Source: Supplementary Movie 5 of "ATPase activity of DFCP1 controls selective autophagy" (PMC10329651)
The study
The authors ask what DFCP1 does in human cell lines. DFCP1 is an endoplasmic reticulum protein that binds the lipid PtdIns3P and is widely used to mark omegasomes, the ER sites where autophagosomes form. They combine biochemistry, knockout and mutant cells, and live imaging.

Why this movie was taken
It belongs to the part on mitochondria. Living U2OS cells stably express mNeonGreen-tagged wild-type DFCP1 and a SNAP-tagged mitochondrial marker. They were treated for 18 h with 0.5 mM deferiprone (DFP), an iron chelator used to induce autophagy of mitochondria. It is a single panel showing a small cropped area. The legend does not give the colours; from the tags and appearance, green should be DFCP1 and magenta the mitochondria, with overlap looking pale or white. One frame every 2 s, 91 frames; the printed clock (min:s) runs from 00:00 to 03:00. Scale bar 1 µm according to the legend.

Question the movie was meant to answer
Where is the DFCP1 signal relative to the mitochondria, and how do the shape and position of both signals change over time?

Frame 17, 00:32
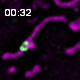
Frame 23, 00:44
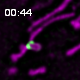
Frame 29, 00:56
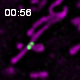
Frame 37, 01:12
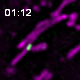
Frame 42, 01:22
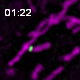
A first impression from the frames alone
DFCP1 constriction and near-complete loss precede visible separation of the bud by about a minute. Seen: the ring (00:32) becomes a C (00:44), two spots (00:56), a bar (01:12) and a fading dot, with only a trace by 02:08. Mitochondrial signal still bridges the junction until 02:58, and a dark gap appears only at 03:00 beside an unbroken parent. Inference: abundant DFCP1 is not needed at the moment of visible separation. It may narrow or mark a neck that other proteins cut, an early cut may be hidden by blur and tethering, or the late break may be unrelated. The order is clear, the causality is not.

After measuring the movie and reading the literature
DFCP1 leaves before the mitochondrial bud visibly separates
In both filmed events (2 of 2), the ring of DFCP1 at the base of a mitochondrial bud shrinks and nearly vanishes before the bud is seen to part from its parent, but the images cannot tell whether the bud was already cut and merely stayed in contact.

A mitochondrial bud emerges sideways from a tubule through a DFCP1 ring in a cell treated with an iron chelator. The first reader said that the ring closes and almost disappears about a minute before the bud visibly separates. The order holds in 2 of 2 events. What it means cannot be settled: no continuity test, and no DRP1, ER or phagophore marker, is available.

In this movie DFCP1 goes from ring to C, two spots, bar and dot at the bud's base. Its signal falls to 6% of the start by 01:56 and 2.4% by 02:08, both upper limits because early frames saturate. A trace lasts until about 02:45. A gap appears only at 03:00, the last frame.

In Movie 6 the dot is last bright at 02:44, at noise by 03:02, and the bud is first free at 03:18. The lag is 16-34 s, so 'a minute' is not a constant. Green there also dims and recovers earlier, so defocus can mimic loss, and the figure's time labels disagree with the clock.

Unbroken magenta looks like a live connection, but the same measurement gives equal values where the bud's tip merely touches an unrelated mitochondrion (82-108, against 2-4 apart). In Movie 6 the freed bud returns to the parent and leaves again without DFCP1. Visible separation is therefore a poor clock for cutting.

In the one event measured, bud magenta grows about 2.6-fold while the ring narrows, including from about 11,000 to 18,000 after the bar stage. This suggests a neck still open then, and argues against a cut at 01:12-01:22. Against that reading, the bud also thins, as tilting into focus would produce, and later values are contaminated, so the apparent levelling off is tentative. Movie 6's bud stays compact.

The best reading is ordinary: loss of the omegasome accompanies completion and movement later releases the bud. Late scission by another factor, or abandoned engulfment followed by routine division, remain possible; the bud's long plain shape keeps the latter alive.

The source paper says that autophagosomes are released after constriction and that DFCP1 at the collapsed omegasome disappears, and Fig. S10a shows a DFCP1-free bud. Fig. 5e stops before both events. The authors' commentary assigns closure to ESCRT proteins. The order is largely known; only the measured lag in two events and bud growth in one are unreported in what I read.

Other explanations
1. True late scission after DFCP1 loss by DRP1 or another factor (about 20%). For: unbroken magenta until 02:58. Against: contact gives the same value. 
2. Aborted engulfment: the ring disassembles, the bud remains an ordinary side branch and later divides (about 14%). For: it becomes a tube of ordinary width, over 2 micrometres if a pixel is about 75 nm (estimated from the figure scale bar), and its weak DFCP1 coat is last seen about f37-f41. Against: the authors present it as engulfed; Movie 6 yields a compact free body.
3. Cut at 01:12-01:22 (the first reader's refuter; below 10%, counted inside the best explanation). Against: bud signal grows from about 11,000 to 18,000 after 01:12, unless it was tilting into focus; the hollow, swollen look at f23-f29 leaves that open.
4. Bleaching or defocus of green (about 4%). For: the temporary dimming in Movie 6. Against: smooth unrecovered decline while bud and parent stay sharp.

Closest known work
Nearest: PMC10329651 (opened; source): same order in words and in Fig. S10a. Left as new: only the measured lag in two events and, in one event, bud growth during constriction.
PMC10761139 (opened; authors' commentary): constriction to one or two DFCP1 dots, closure completed by ESCRT proteins; no mitochondrial separation timing.
PMC6739445 (opened passages): live DFCP1, LC3 and mitochondria in ivermectin mitophagy, engulfing mitochondrial fragments; no bud on a tube in the passages read.
PMC9562894 (opening text only): omegasomes shrink and disappear once the autophagosome is complete.
Yamashita et al. 2016 (not opened; reference title): division concurrent with autophagosome formation, independent of Drp1; a lead only.

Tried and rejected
Path-bottleneck test of continuity: finds the f91 gap but scores independent touching mitochondria equally high, so cannot prove continuity. Left blob as a second touching control: stayed 78-140 and never clearly parted on that path in f65-91, uninformative. First bud mask included neck and parent pixels; replaced by a centreline sum, itself contaminated at f62, f65 and f73-80. Movie 6 component search usable only where the bud is fully isolated. Green flecks at f87-90 are at the noise limit (38 vs 35). Movie 6 green dims and recovers at f67-76, so its loss time is a range. Bud growth was not measured in Movie 6. Literature searches on division during mitophagy found nothing closer.

